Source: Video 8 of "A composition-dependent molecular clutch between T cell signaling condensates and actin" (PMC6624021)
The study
The authors use purified proteins on supported lipid bilayers, and live Jurkat T cells, to study how condensates organised around the membrane adaptor protein LAT interact with actin at the immunological synapse, the contact face of an activated T cell.

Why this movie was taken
It is part of the live-cell work on the composition of LAT condensates. A Jurkat T cell (human T cell line) sits on a fluid supported lipid bilayer coated with ICAM-1 and OKT3, an antibody to the CD3ε subunit of the T cell receptor that activates the cell. Magenta is LAT-mCherry; green is Nck-sfGFP (an adaptor protein that can join LAT condensates); overlap looks white. The text says LifeAct-BFP was also expressed; it is not shown here. Nck tends to have high background from soluble protein. Single merged panel, TIRF microscopy, which images the cell face touching the bilayer. Frames every 5 s, printed clock 0 to 105 s; field 24 x 24 µm, scale bar 5 µm. No drug treatment is stated.

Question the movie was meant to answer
How are LAT and Nck distributed across the contact face over time, and does the amount of Nck relative to LAT in the condensates stay the same or change?

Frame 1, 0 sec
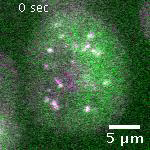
The Jurkat cell is signalling through LAT condensates across its contact with the bilayer. OKT3 engages the T cell receptor, and from other work Lck and ZAP-70 then phosphorylate LAT. Phosphorylated LAT binds Grb2 and Gads, whose multivalent partners SOS1 and SLP-76 crosslink it into membrane condensates. Nck joins mainly through phosphorylated SLP-76, and its SH3 domains recruit WASP, which drives Arp2/3 actin assembly. Actin flowing inward from the cell edge normally carries condensates toward the synapse centre. The experiment asks whether Nck stays in proportion to LAT along that path.

The cell is already spread and activated at this first frame, with a footprint about 15 µm across and roughly a dozen LAT clusters. Most clusters between edge and centre contain both LAT and Nck, so adaptor recruitment is under way. A few clusters nearer the centre, and a dim central LAT patch, show little Nck. They may have lost Nck while moving inward, or never held much; one frame cannot tell. The patch could also include LAT on vesicles just beneath the membrane. Diffuse Nck, probably largely soluble protein, is much stronger on one side of the cell, so Nck has to be judged against its local background.

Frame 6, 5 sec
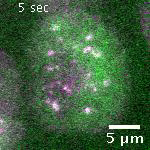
The cell appears to be carrying its LAT condensates inward. Over 5 s, several clusters between one edge and the dim central LAT patch shift about 0.5-0.7 µm toward it, roughly 0.1 µm/s. That suits retrograde actin flow, which averages about 0.09 µm/s in other T cell synapses [PMC2912367], although actin is not shown. Clusters on the opposite side stay nearly still or slip slightly outward, so some of the shift could be movement of the whole cell.

Near the leading part of that same edge, a Nck-rich cluster with some LAT brightens where there was only a faint patch, probably a condensate assembling or growing there. At the patch, a LAT focus that still holds some Nck now sits inside the haze. It is probably the mixed cluster that lay beside the patch, moved in by about 0.9 µm; that is fast, but not out of reach of actin flow.

One inward-moving cluster loses much of its Nck relative to LAT, while its neighbour hardly changes. Composition therefore has no consistent trend yet.

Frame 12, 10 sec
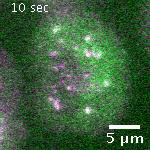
The T cell keeps moving its LAT condensates toward the middle of the contact, but the motion cannot yet be told from a shift of the whole cell. Clusters on the side with less diffuse Nck advance about 0.3-0.9 µm, and one on the Nck-rich side moves about 0.8 µm the same way. No bright condensate moves against them; only two faint clusters near the Nck-rich side do, and they are too weak to follow reliably. The bright condensates below the centre and far into the Nck-rich zone hardly move, so if actin flow is the cause it carries some condensates much more than others.

Composition is steady. The condensates on the Nck-rich side read slightly richer in Nck and the inward-moving double cluster slightly poorer, but these differences are no larger than the background noise allows, so neither binding nor loss of Nck is shown.

The central LAT focus persists with moderate Nck, and the haze around it holds its LAT level.

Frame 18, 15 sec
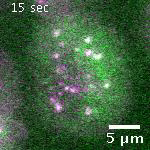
The T cell is accumulating LAT at the centre of the contact without a rise in Nck around it. The central focus now reads as a pair of puncta, each with some Nck, inside a broader LAT-rich haze. Condensates may be arriving or merging there, or LAT vesicles may have come close to the membrane; vesicular LAT is known to reach the synapse after the first plasma-membrane clusters form [PMC5964120]. No cluster can be followed into the patch.

Composition does not shift one way. The cluster that had lost Nck at 5 s regains it while moving in about 0.6 µm, the outermost one gives up a little, and the double cluster and the condensates in the Nck-rich zone stay about the same. Nck content is therefore not simply falling as condensates travel.

Nearly all clusters shift the same way by 0.2-0.6 µm, including some that lie beyond the centre and so move slightly away from it. The whole cell is probably drifting. Larger shifts on the side moving inward still leave room for actin-driven transport.

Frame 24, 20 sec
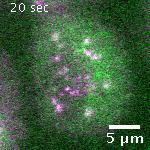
The T cell is changing the Nck content of one condensate while Nck stays plentiful around it. On the Nck-rich side, a condensate that had been strongly Nck-rich now reads as LAT-rich over most of its area, and has moved about 0.4 µm toward its LAT-rich neighbour without clearly merging. Diffuse Nck there remains strong, so a weaker soluble pool is a poor explanation. Phosphorylated SLP-76 may be losing its Nck, or LAT may be joining from nearby. Other clusters do not follow: one inward-moving cluster tips toward LAT, while the one below the synapse centre reads slightly more Nck-rich, so there is still no uniform trend.

Uniform cell drift, which I favoured last time, now fits less well. Three clusters on the side with less Nck move inward 0.4-0.6 µm, while the double cluster and two on the Nck-rich side barely move, as expected if actin flow carries only some condensates.

The central LAT patch resolves into several puncta, still with little Nck, but compression limits that detail.

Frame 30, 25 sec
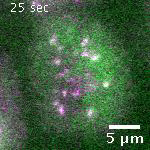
The T cell's LAT condensates are exchanging or varying in Nck content rather than losing it steadily. On the Nck-rich side, the condensate I described as turning LAT-rich now holds substantial Nck again, so that loss was not sustained. A nearly stationary condensate nearer that edge becomes more compact, brighter and Nck-rich, suggesting local adaptor recruitment. On the opposite side, one cluster regains Nck while the next one toward the centre tips toward LAT. Reversible Nck binding to phosphorylated SLP-76 could produce such swings, though noise and compression could too.

Transport remains uneven and not purely inward. Clusters on the side with less Nck shift about 0.5-0.7 µm, but the double cluster partly skirts the centre. Two on the Nck-rich side move inward about 0.5 µm, while others barely move. Local differences in actin flow or coupling could explain this better than uniform drift.

The centre keeps a strong LAT focus with little Nck, but the separate puncta seen earlier do not persist clearly.

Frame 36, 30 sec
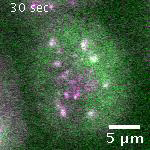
The T cell is building up LAT at the synapse centre without a matching rise in Nck. The central LAT patch broadens and brightens, and a condensate beside it moves about 0.5 µm closer. Those approaching from the side with less diffuse Nck show no shared change: one reads a little more LAT-rich, another regains some Nck, and the outermost is unchanged. Nck is therefore not leaving all condensates as they near the centre, and the LAT build-up could come from arriving clusters or from LAT on vesicles beneath the membrane.

On the Nck-rich side, where two condensates lay side by side, the cell now has only the Nck-rich one. Its LAT-rich neighbour may have joined it, joined the near-edge condensate on its other side, or dispersed; no join was captured. The compact Nck-rich focus deeper in the Nck-rich zone has dimmed, so its brightening was not sustained.

Most condensates shift the same way by 0.2-0.6 µm, including some beyond the centre that move outward. I discounted whole-cell drift too strongly; it probably adds to any actin-driven transport.

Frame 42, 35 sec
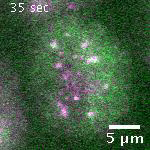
The T cell begins a new condensate close to its edge. Between the outermost condensate on the Nck-poor side and the near-edge one on the Nck-rich side, a faint, Nck-rich spot appears where neither protein stood out before, about 8 µm from the centre. Both proteins rise together there, as expected if phosphorylated LAT and SLP-76 recruit Nck during assembly.

Among the older condensates, the double cluster beyond the centre turns more LAT-rich while barely moving. The others change too little to read a trend, and the outermost one keeps or gains Nck.

The brightest Nck-rich condensate now has LAT-rich spots on and beside it. Its earlier LAT-rich neighbour therefore may not have dispersed; it may have stayed attached, poorly resolved, or new LAT may have joined.

At the centre, one of two LAT foci almost disappears while the other brightens, so LAT may have passed between them or one may have left the TIRF field. Clusters on the Nck-poor side advance about 0.3-0.5 µm while those beyond the centre hardly move, which favours uneven transport over simple drift here.

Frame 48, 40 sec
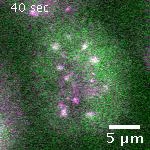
The T cell keeps its newest condensate and starts to carry it in: the faint, Nck-rich spot near the edge persists, with slightly more of both proteins, and moves inward about 0.4 µm.

The double cluster beyond the centre holds more Nck again, so its tilt toward LAT at 35 s was not sustained. Several others, including those approaching on the Nck-poor side, also read slightly richer in Nck while moving inward, which gives no sign of steady Nck loss along the path. Reversible Nck binding to phosphorylated SLP-76 could explain this, but single 5 s changes of this size are close to the noise. The LAT focus at the far side of the central patch instead becomes more LAT-rich.

The brightest Nck-rich condensate loses its separate LAT-rich spots, which may have merged or dispersed. Two small LAT-containing foci appear between it and the centre, about 2-3 µm away. That is too far for flow at the rates seen here, so they are probably new clusters or LAT vesicles.

Clusters on the Nck-poor side advance about 0.4-0.5 µm, while those on the Nck-rich side barely move, so transport remains uneven.

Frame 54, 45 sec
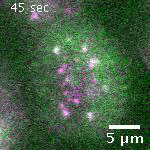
The T cell now shows a clearer inner-outer difference in condensate composition: the outermost condensate on the Nck-poor side holds ample Nck, while the next one inward turns strongly LAT-rich. Both move inward by about 0.5 µm, so Nck content does not simply follow movement. The pattern fits Nck leaving SLP-76 deeper in the synapse, but the cluster below the centre reads no poorer in Nck, and LAT gain could contribute to the inner change. The young condensate near the edge also stays Nck-rich as it moves in about 0.4 µm.

The brightest Nck-containing condensate again has a LAT-rich spot, now on its centre-facing side. LAT and Nck may be unevenly distributed within it, or a small LAT cluster may remain attached, so the spot I thought had merged or dispersed may only have been unresolved.

The central LAT haze reads as several Nck-poor puncta beside a stationary focus, though compression limits this. Of the two small LAT foci I noted at 40 s, only one faint trace remains, so lasting new clusters now seem less likely.

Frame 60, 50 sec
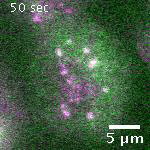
The T cell is moving a file of condensates toward the synapse centre on the Nck-poor side, and these now grade from Nck-rich near the edge to LAT-rich inside. All three advance about 0.4-0.6 µm (roughly 0.1 µm/s), as actin-driven transport could produce. The outermost keeps most of its Nck, the middle one recovers some of what it had lost at 45 s, and the innermost turns from mixed to LAT-rich. Nck may be leaving phosphorylated SLP-76 in the innermost one, but the middle one's recovery shows the gradient is not built by one-way loss.

The young condensate near the edge brightens in both proteins and is still among the richest in Nck, so assembly there has continued for 15 s.

On the Nck-rich side, the cell keeps Nck in its condensates. The brightest becomes more compact and barely moves, and a faint one level with the centre sharpens, probably through local recruitment of both proteins.

Central LAT spreads into a broader, brighter, Nck-poor patch as its lowest focus dims by about half. That focus keeps its place, so its LAT may have loosened or spread rather than moved off.

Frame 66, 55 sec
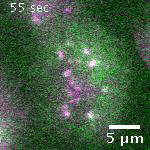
The T cell keeps drawing the Nck-poor-side file toward the synapse centre, but the edge-to-centre composition gradient I described at 50 s breaks down. The outermost condensate moves about 0.3 µm and loses more than half of its Nck with little loss of LAT. The middle one moves about 0.5 µm and keeps the Nck it had regained. Nck loss therefore is not steady along the path, though the outermost change alone would fit unbinding from phosphorylated SLP-76.

The cluster below the centre again gains Nck relative to LAT while nearly still, so its tilt toward LAT was also not sustained. Reversible Nck binding remains plausible, but swings this brief could be noise or compression. The young condensate behind the file moves in about 0.3 µm and stays Nck-rich, but its LAT weakens.

On the Nck-rich side, the brightest condensate stays put and its two parts now read as one compact body, perhaps merging. The faint cluster level with the centre dims, so the recruitment I inferred there did not last.

Central LAT narrows into a Nck-poor ridge; the innermost member of the file fades beside it, possibly joining it.

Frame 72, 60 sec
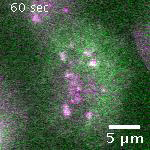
The T cell brings the inner end of its condensate file up against the central LAT patch. The middle member moves about 0.4 µm inward, and its LAT now runs almost continuously into the patch, with its Nck content little changed. The innermost member already lies within the patch's outer end, as a weak spot. They may be fusing or only abutting, and compression blurs their boundary. Behind them, the outermost condensate moves about 0.4 µm and regains a little Nck.

Transport begins to look convergent. The double cluster and the condensate below the centre, which had been moving with everything else, stop and turn back toward the middle by about 0.2 µm each, while the file continues the other way. The step is small, but whole-cell drift would not produce it and inward actin flow could. The two parts of the double cluster are now closer and more alike.

The cluster below the centre tips back toward LAT, whereas the brightest condensate keeps its Nck, with LAT concentrated on one side. Nck loss does not depend on transport alone, and Nck stays scarce in the central patch. The young condensate behind the file now reads mixed rather than Nck-rich.

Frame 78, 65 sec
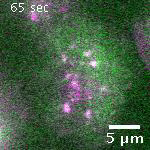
The T cell is still converging its condensates on the synapse centre, and the double cluster has condensed into what reads as one body. This cluster moves about 0.5 µm toward the LAT patch, and its two parts now form a compact, LAT-rich focus, which fits coalescence during transport, though they may only be unresolved. The outermost condensate of the file moves about 0.7 µm from the other side while losing LAT signal, so opposing motion persists. That favours inward actin flow over cell drift, although actin is not shown.

In the central patch, LAT forms a brighter focus that still holds some Nck. It stands where the innermost member of the file had arrived, so that condensate has probably come to rest there and gathered LAT, perhaps from the patch around it. The middle member dims slightly about 1.5 µm behind it and remains separate.

The brightest condensate stays put and looks evenly mixed, with its overall Nck share unchanged, so its lopsidedness at 60 s did not last and may have been partly compression.

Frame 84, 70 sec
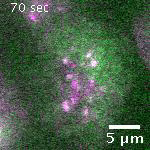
The T cell keeps drawing condensates toward the synapse centre, from both sides of it. The outermost condensate on the Nck-poor side advances about 0.3 µm and regains LAT and Nck together, while the condensate below the centre moves about 0.5 µm the opposite way and dims. Such convergence again favours inward actin flow over drift. The coalesced double cluster also shifts about 0.5 µm, partly sideways along the central patch, and remains one LAT-rich body, which strengthens the case for a lasting merger.

Central LAT now reads as a chain of Nck-poor foci running almost to that body, with a second LAT-rich strand toward the Nck-rich side. These may be condensates gathering or LAT vesicles close to the membrane; compression limits the detail. The middle member of the file persists as a distinct spot with some Nck.

On the Nck-rich side, the near-edge condensate has closed on the brightest one, from about 3 µm at the start to about 1.6 µm now, because it travels inward while the brightest stays put. Both keep their Nck, while Nck remains scarce in the centre.

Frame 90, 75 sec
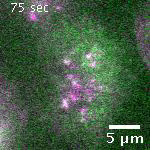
The T cell keeps converging its condensates on the synapse centre while its contact with the bilayer shrinks. The edge behind the file, on the Nck-poor side, has drawn back by roughly 2 µm since the start, whereas the Nck-rich edge has hardly moved. Retraction may therefore help bring in the file, whose outermost member moves about 0.3 µm. It cannot easily explain the condensate level with the centre on the Nck-rich side, which has moved inward about 0.2-0.4 µm per interval since 65 s beside a stationary edge. The merged double cluster and the condensate below the centre each move about 0.4-0.5 µm the opposite way to the file, so inward actin flow remains the better general explanation.

Composition still does not follow movement. The merged cluster gains some Nck relative to LAT as it moves in. The condensate below the centre becomes LAT-rich at its leading end and trails a fainter mixed tail, perhaps stretched by flow or shedding material. Reversible Nck binding to phosphorylated SLP-76 could produce both, but so could noise.

The second LAT strand breaks into weaker spots. The central patch remains mostly Nck-poor, although its upper focus now shows some Nck. On the Nck-rich side, the brightest condensate dims while holding its position.

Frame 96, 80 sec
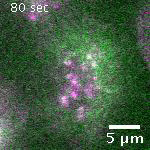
The T cell keeps converging condensates on a largely Nck-poor centre, although movement is uneven. The outermost condensate on the Nck-poor side advances about 0.4 µm, while the merged double cluster moves about 0.5 µm the opposite way, again favouring inward actin flow over drift. The middle member of the file hardly moves and is now joined to the innermost, resting focus by nearly continuous LAT, so the two may be merging or just abutting.

The upper central focus loses the Nck it showed at 75 s. The outermost condensate also reads somewhat more LAT-rich, but the merged cluster holds its Nck share, and the condensate below the centre becomes more evenly mixed. Its LAT-rich leading end, like the stretching I inferred, does not last. Nck may be unbinding from SLP-76 in places, without a common trend.

On the Nck-rich side, the brightest condensate dims further, losing LAT but not Nck. The LAT strand is back as a broader, diffuse patch, perhaps clusters regrouping or LAT vesicles near the membrane, though compression blurs it.

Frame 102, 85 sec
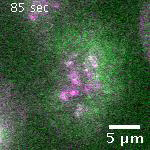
The T cell now brings its merged double cluster into contact with the LAT-rich centre. The cluster moves about 0.7 µm inward, its largest step in recent intervals, and its LAT joins the lowest central focus in a continuous, Nck-poor bar. They may be fusing or only touching, since one frame cannot separate the two. The outermost condensate on the Nck-poor side hardly moves this time, so opposing motion is weaker evidence for convergent actin flow here. It keeps its mixed composition.

The chain I described at 80 s opens above the bar, so its lowest focus had not joined the rest. Its upper two foci, the middle and innermost members of the file, are instead almost one body, with barely a dip in LAT between them. On the Nck-rich side, the diffuse LAT patch breaks into smaller foci, as clusters or vesicles might when regrouping, though compression limits this. The brightest condensate keeps its place, gains a LAT-rich spot and loses Nck, partly reversing its change at 80 s. The condensate below the centre becomes looser and stays mixed.

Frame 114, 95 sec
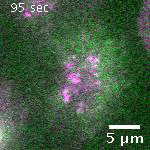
The T cell probably merges two of its file condensates at the centre. By 90 s no dip in LAT separates the middle and innermost members, and by 95 s they form one brighter, more compact, LAT-rich focus. Coalescence would explain this without new LAT, though two touching bodies below the resolution would look the same.

The continuous LAT bar I saw at 85 s does not hold. Its inner part dims by 90 s and is only a weak LAT haze at 95 s, while the merged double cluster stays bright beside it. They had probably touched rather than fused, or the inner LAT dispersed or left the TIRF field.

Convergence slows: over 10 s the outermost condensate and the double cluster advance only about 0.3 µm or less. The one below the centre moves in by at least 0.5 µm.

Several condensates lose Nck relative to LAT, and the outermost loses nearly all of it while keeping its LAT. Nck may be unbinding from phosphorylated SLP-76 with little transport. The double cluster and the near-edge condensate on the Nck-rich side fall at about the same time, so a change shared across the contact, such as focus or the fading diffuse Nck, could contribute.

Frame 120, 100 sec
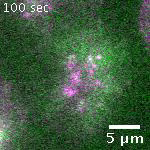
The T cell shows a new, sharply bright focus beside the two condensates on the Nck-rich side. The near-edge condensate and the formerly brightest one have stayed two separate bodies, now only about 1.3 µm apart, and the brightest has become the dim, Nck-poor one on the centre-facing side. The new focus, with some Nck, lies about 1.3 µm from the near-edge condensate, further out in the diffuse Nck. It could be a fragment pulled from the elongated LAT signal seen there at 95 s, or a condensate newly formed. The near-edge condensate regains the Nck it had lost.

The merged double cluster moves about 0.7 µm inward and rounds up, still LAT-rich, taking the place of the haze that lay beside it. It may have collected that LAT, as liquid-like condensates can, though the gap to the central focus remains. That focus becomes dimmer and looser but stays a single body.

On the Nck-poor side, the outermost condensate dims and still holds almost no Nck. Behind it lies a mixed spot, probably the condensate that formed near the edge at 35 s and has followed it in. The condensate below the centre loses LAT faster than Nck.

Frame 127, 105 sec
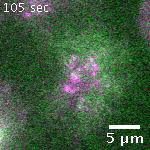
The T cell ends with its LAT gathered into a small central area and much of its Nck gone from the condensates. On the Nck-rich side, the outer focus seen at 100 s disappears, so it was brief. The formerly brightest condensate brightens in LAT at the place it has long held, now with almost no Nck, and a second LAT-rich focus lies just inward. The near-edge condensate dims beside it.

The merged double cluster advances about 0.5 µm, narrowing its gap to the central focus, which holds position, becomes more compact and keeps some Nck. The original outermost condensate is now faint and LAT-rich; the mixed spot behind it is the younger condensate. The one below the centre loosens, having lost most of its LAT while keeping a mixed composition.

Across the movie, LAT converges, probably on actin flow. Nck relative to LAT ends well below its starting level in four of the followed condensates, the outermost, the double cluster, the brightest and the one level with the centre on the Nck-rich side. It changes little in the central ones and below the centre. Single 5 s swings are mostly close to noise and hide this slower fall.

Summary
OKT3 engages the T cell receptor. In known biology, Lck and ZAP-70 then phosphorylate LAT, which Grb2, SOS1, Gads and SLP-76 crosslink into condensates. Nck joins mainly through phosphorylated SLP-76 and promotes actin assembly via WASP.

At 0 s the cell is already spread, with scattered condensates, mostly holding both proteins, and a dim, Nck-poor LAT patch near the centre. A file of condensates travels in from the Nck-poor side; its innermost member comes to rest at the centre by about 65 s. A new Nck-rich condensate forms near the edge at 35 s and follows the file in. From about 60 s, condensates beyond the centre move the opposite way, so the convergence is not just cell drift. Meanwhile the Nck-poor edge withdraws by 2-3 µm while the Nck-rich edge stays put. Retraction may help move the file, but condensates also move in beside the still edge, so inward actin flow is the likely main cause, though actin is not shown. The double cluster reads as one body from 65 s, and the file's two inner members from 90 s; both probably coalesced. Other contacts, such as the LAT bar at 85 s, came apart.

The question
Partly. LAT starts scattered and gathers centrally, where its signal rises by nearly half while Nck does not. Nck relative to LAT changes, but not equally. Over the followed condensates together the ratio stays near 0.6 until about 90 s and falls to about 0.4 by 95-105 s (display intensity, local background removed). Four fall by more than half: the outermost on the Nck-poor side, the double cluster, the brightest on the Nck-rich side and the one level with the centre there. The last declines gradually as it moves in from 65 s, the clearest case of loss with transport. The inner two file members and the condensate below the centre show no clear net fall. Most single 5 s swings are close to noise. Several falls come together late, so time may matter as much as position. Diffuse Nck also dims; a neighbouring cell's Nck does not, which argues against bleaching alone, but focus and compression prevent a firm ratio. A simple edge-to-centre comparison is not enough: the Grb2 movie of the same study shows a similar drop although Grb2 is reported as maintained. Tracks from many cells are needed.

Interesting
1. The double cluster and the condensate below the centre drift sideways or slightly outward until about 55 s, then turn inward. The flow may have recentred, or their grip on actin changed. The reversal is fairly certain, its cause is not. Tracking them against the unshown LifeAct channel and the cell outline would test this.

2. The outermost condensate on the Nck-poor side travels at about 0.08 µm/s from 25 to 75 s, slows, and by 95 s has lost nearly all its Nck while its LAT is still bright. Slower actin flow near the centre is known in other T cells [PMC2912367]. Losing Nck after slowing would suggest that the place reached or the age of the condensate, rather than motion, releases Nck. Moderate confidence. Comparing its speed with local actin speed and with phosphorylated SLP-76 would test this.

3. The contact shrinks on one side as the condensates gather, and only one new condensate is clearly seen forming near the edge after 10 s, so assembly at the edge may be waning with the protrusion that feeds it. Moderate confidence for the retraction, low for the link, since faint clusters could be missed. Imaging actin and the whole cell edge for longer would test it.

